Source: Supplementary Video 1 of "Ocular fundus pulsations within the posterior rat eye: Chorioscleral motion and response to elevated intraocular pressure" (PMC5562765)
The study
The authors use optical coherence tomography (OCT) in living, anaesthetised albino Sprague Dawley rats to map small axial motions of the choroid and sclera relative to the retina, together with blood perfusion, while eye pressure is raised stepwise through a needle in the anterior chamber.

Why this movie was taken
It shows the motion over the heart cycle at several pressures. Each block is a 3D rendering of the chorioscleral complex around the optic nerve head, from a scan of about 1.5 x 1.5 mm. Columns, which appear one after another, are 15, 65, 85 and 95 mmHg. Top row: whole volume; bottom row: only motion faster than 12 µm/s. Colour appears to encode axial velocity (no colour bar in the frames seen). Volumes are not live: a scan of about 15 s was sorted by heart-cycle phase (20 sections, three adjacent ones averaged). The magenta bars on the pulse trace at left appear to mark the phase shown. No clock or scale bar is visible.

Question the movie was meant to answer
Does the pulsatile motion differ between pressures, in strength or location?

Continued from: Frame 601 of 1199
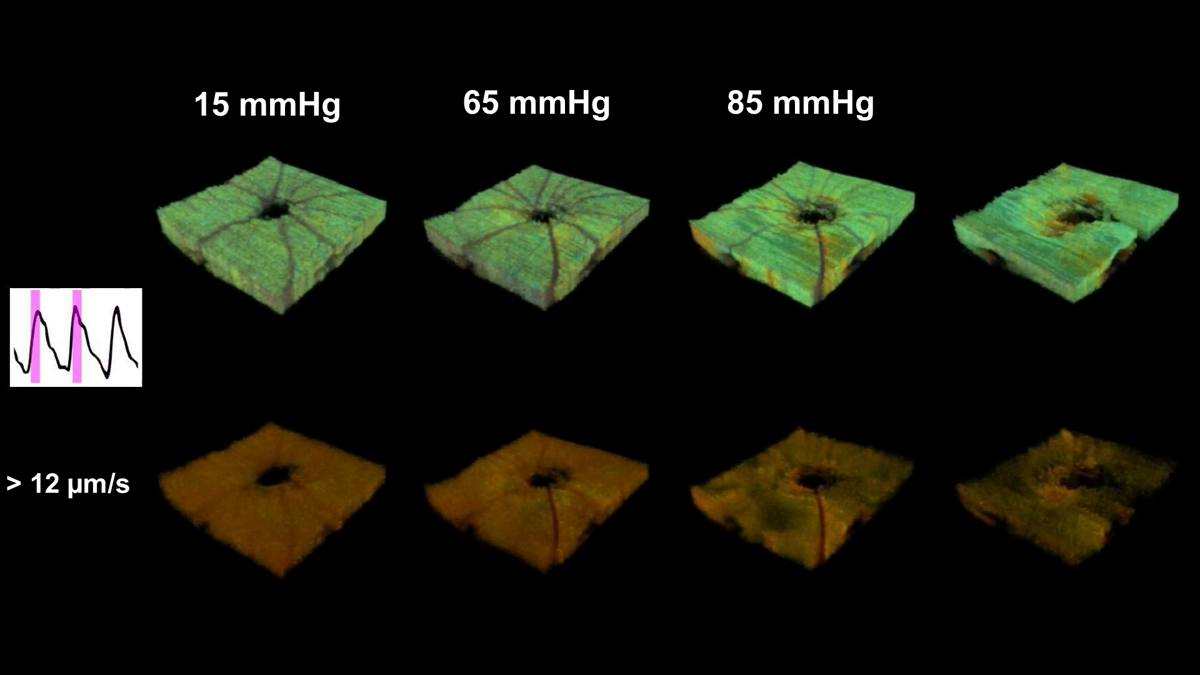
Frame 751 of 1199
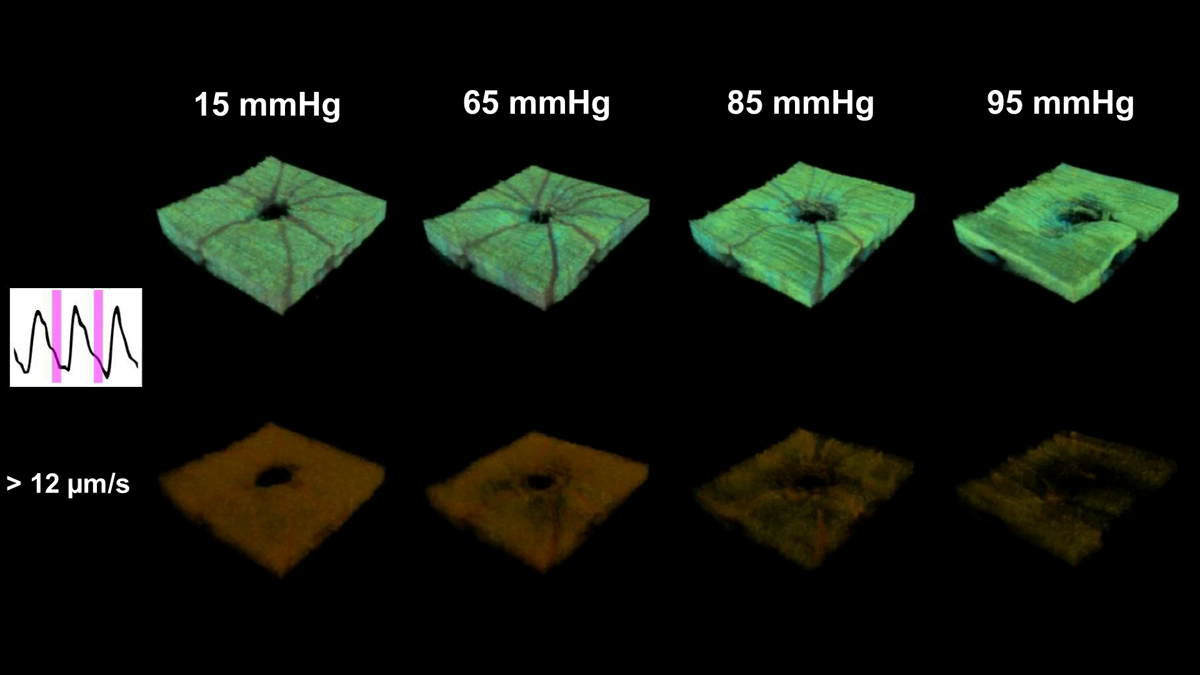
At 95 mmHg, now confirmed by the label, the tissue around the nerve head still moves with the heartbeat, so the systolic pattern was not simply a static artefact. The rim and a nearby edge carry distinct velocity at systole, lose much of it early in the fall, shift the opposite way by late diastole, and regain the systolic pattern in what is probably a replay. The two flanking patches swing against the rim: their opposite velocity is strongest around systole and fades as the pulse falls, and one crosses slightly to the other side in diastole. Such opposed motion is almost absent at the lower pressures. Much of the remaining tissue changes little.

The in-step motion is thus more confined to the nerve head than at 85 mmHg, yet the rim itself swings about as strongly. Larger ciliary arteries probably still distend while downstream filling is reduced, and the flanks may be levered the other way. The pulse could also push the tissue from behind the eye, and because motion is measured relative to the retina, a moving reference could imprint an opposite swing on still tissue.

Retinal vessel shadows stay nearly absent throughout the cycle, so no systolic refilling is visible, though signal loss limits this. A pulsing wall does not prove through-flow: tissue may throb while poorly perfused.

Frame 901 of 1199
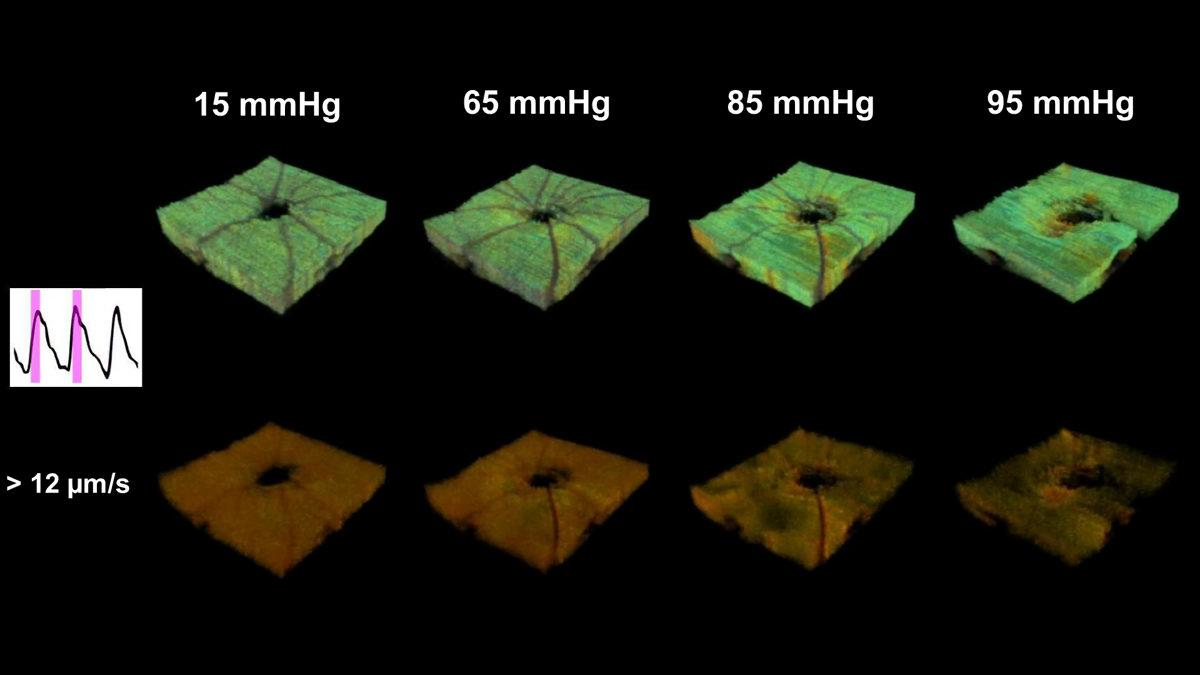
With all four pressures now cycling in step, the strongest pulsation grows from 15 to 85 mmHg, then becomes more confined to the nerve head at 95 mmHg. It does not simply spread with pressure: a modest swing is shared by most of the tissue at 65 mmHg, whereas at 85 mmHg more of it swings strongly but other parts barely move. At 95 mmHg the rim swings about as much as at 85, with the flanking patches again moving against it. At every raised pressure the peripapillary tissue stays reversed through late diastole to the foot of the upstroke, flips by the systolic peak and loses the pattern as the pulse falls, sooner at 95 than at 65 mmHg. A short, fast systolic displacement followed by a longer, slower return is what arterial filling and recoil should produce. The cycles match so closely that they are probably replays, so they do not show beat-to-beat consistency.

The fast signal left in diastole behaves differently, falling steadily from 15 to 95 mmHg. This further weakens my early reading of it as shared motion: much of it may be velocity noise, perhaps partly from moving choroidal blood, which would lessen as perfusion fails. Signal or processing differences between scans could also explain it.

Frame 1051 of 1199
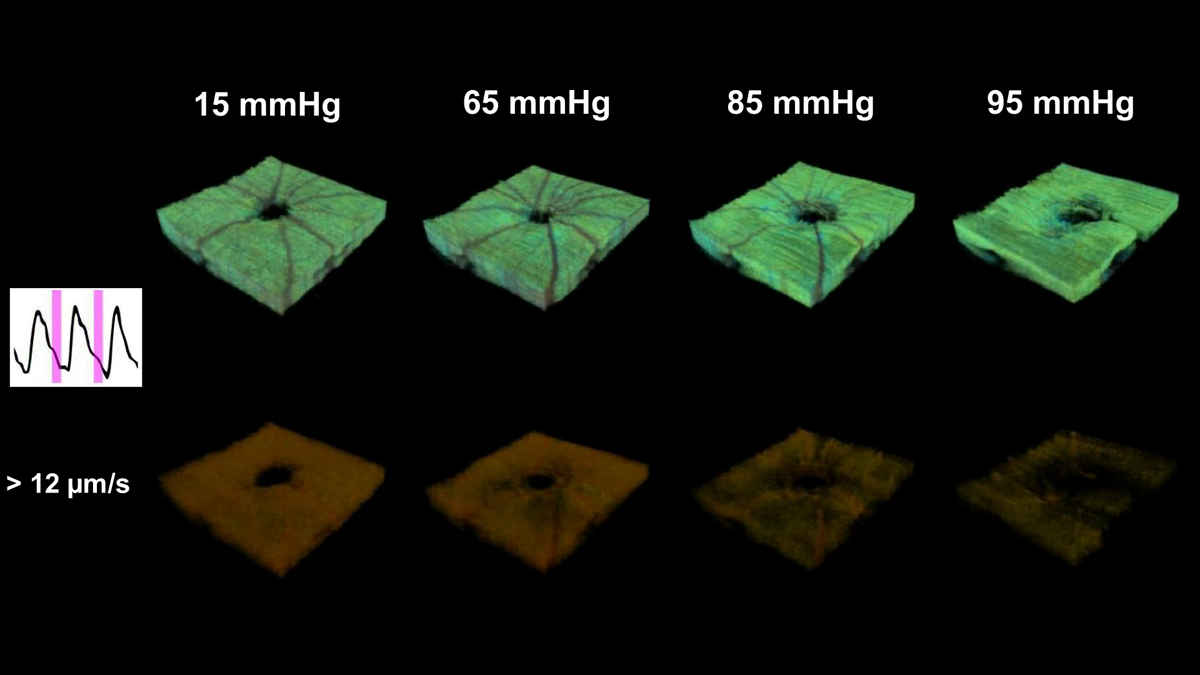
The peripapillary choroid and sclera go through the same cycle again at every raised pressure, so this interval adds detail rather than a new response. The systolic pattern fades as the pulse falls and reverses by late diastole. At 65 and 85 mmHg the reversal is widest near the foot of the upstroke, then flips by the peak. Simple elastic emptying should be fastest early in the fall, so this late deepening fits vessels narrowing further as arterial pressure nears its minimum. A lag between eye and recorded pulse would look similar.

At 85 mmHg the outer edge again keeps its fast signal well into the fall, after the rim has lost much of its own, so it probably has its own supply or delay. The patch away from the nerve stays dark until its surroundings dim too, as tissue that hardly moves would.

The narrow strip on the large vessel shadow is probably signal projected from pulsing retinal blood: it follows the vessel, strengthens at systole, remains in diastole at 85 mmHg when the flanking tissue is dark, and is missing at 95 mmHg, where the shadow too is nearly gone. In mice, large retinal vessels cast similar trails of false motion onto the choroid (PMC8884196).

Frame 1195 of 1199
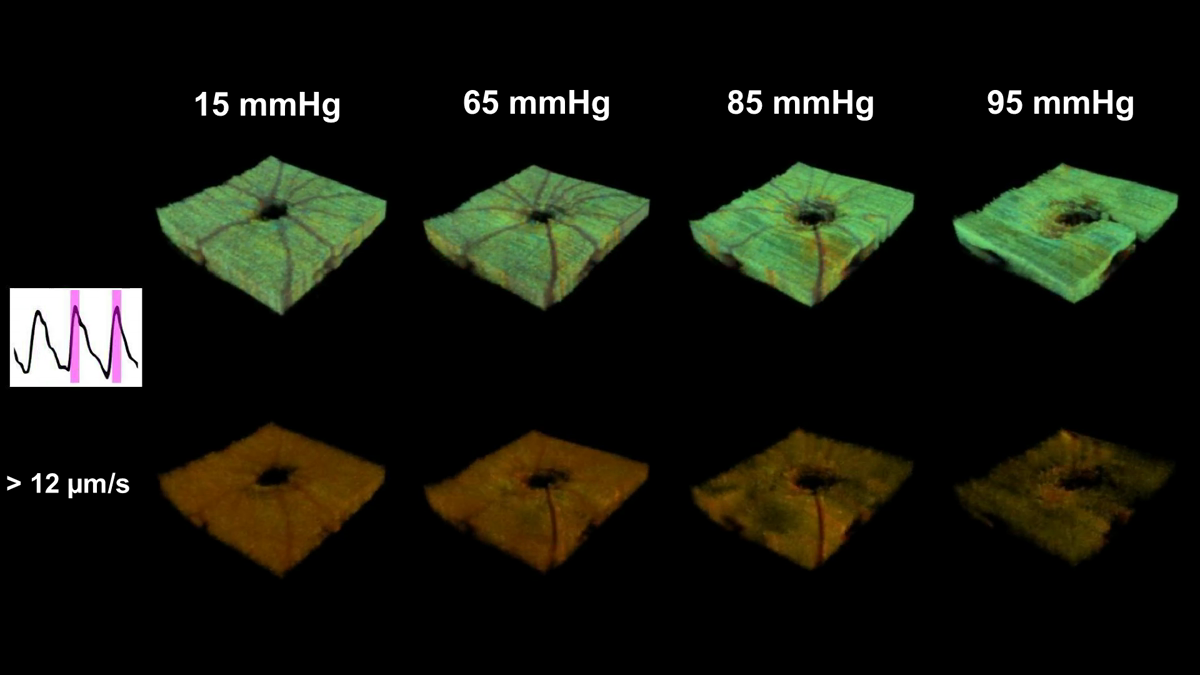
The choroid and sclera complete another diastole and end in systole, with the same pressure-dependent pattern. The peripapillary tissue reverses near the pulse minimum at the raised pressures and flips back by the peak, while 15 mmHg changes only weakly.

The strip on the large vessel shadow dims with the flanking tissue as the pulse falls but keeps its contrast with it through diastole, clearly at 85 mmHg and faintly at 65. This persistence supports retinal blood flow as its source rather than chorioscleral movement.

On the upstroke the rim regains its fast signal slightly later at each higher pressure: midway up, it has recovered about 70% of its swing at 15 mmHg, 45% at 65, 35% at 85 and 30% at 95. By the current frame, near the peak, the raised pressures have recovered similar fractions. Arteries may open later when eye pressure approaches arterial pressure, but the delay is shorter than the phase averaging and each scan was sorted separately.

The movie thus shows pulsation changing in both strength and location: locally strongest at 85 mmHg, then limited mainly to the nerve head at 95, where flanking tissue moves against the rim. Arterial unloading followed by failing inflow probably explains this, though neither is measured here.

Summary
The choroid gains blood in systole and drains in diastole, moving itself and the underlying sclera. Raising eye pressure lowers the pressure holding vessels open, probably making arteries distend more per beat until inflow fails. The movie has no clock, so times are frame numbers; one cycle repeats every 100 frames, and later cycles are probably replays of phase-sorted data.

At 15 mmHg (frames 1–196), velocity shifts weakly and evenly. At 65 mmHg (from 202), patches beside the nerve head stand out at systole and shift the opposite way by late diastole (by 352), while a modest swing is shared by most of the tissue. At 85 mmHg (shown by 400), the strongest swing is larger but patchier: an outer edge lags the rim and another patch barely moves (to 598). At 95 mmHg (shown by 601), the rim still swings about as much, patches flanking it move against it, and the retinal vessel shadows are nearly gone. All four then cycle together to 1195. Posterior ciliary arteries, which in rats arise from the ophthalmic artery (PMC6848998) and run beside the nerve, are the likely drivers there, but they are not resolved.

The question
Yes, pulsation appears to differ in strength and location, but the movie answers only partly. It is weak and diffuse at 15 mmHg (frames 1, 151), strongest beside the nerve at 65 (202, 352), locally strongest and most uneven at 85 (400, 553, 598), and mainly at the nerve head at 95, with opposed motion in its flanks (601, 751). Rim motion above 12 µm/s swings similarly at 65, 85 and 95 mmHg; what changes most is the tissue around it. The late-diastolic and systolic views at 751 and 1195 compare all four directly.

The ranking is relative: this movie has no velocity scale. The study's wide-field movie uses similar hues on a signed ±20 µm/s scale, positive in systole and negative in diastole, which supports true reversal. The fast display may show only one direction, and each pressure is one phase-averaged scan. Residual scan motion and lost signal, worst at 95 mmHg, could alter apparent strength and extent. The movie shows no independent repeats and cannot establish arterial mechanism or blood flow.

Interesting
Most retinal vessel shadows are thinner at 85 mmHg and nearly vanish at 95 mmHg while nerve-head tissue still pulses (601, 751, 1195). Retinal vessels may empty before the ciliary arteries lose their pulse, or the shadows may be lost to poor signal. Moderate confidence; test with simultaneous OCT angiography and arterial pressure recording while eye pressure is raised and lowered.

At 95 mmHg, patches flanking the nerve head swing against the rim (601–751, 901), which is almost absent at lower pressures. The rim may lever its surroundings, or a moving retinal reference may imprint the opposite swing. Low to moderate confidence, given the streaks; test with repeat scans along a different axis and a reference other than the retina.

At 85 mmHg, tissue beside the large vessel shadow moves first, then the rim, then the outer edge, which also fades last (403–441, 577–601). Choroidal territories may fill in turn. Low to moderate confidence, since scan lines come from different beats; test with phase maps and dye-filling angiography.

At 65 and 85 mmHg, peripapillary reversal is widest near the pulse minimum rather than early in the fall (352–400, 553–598). Arteries may narrow further in late diastole. Low confidence, since a delay between the recorded pulse and the eye would look similar; test by imaging ciliary artery diameter with locally timed pressure.

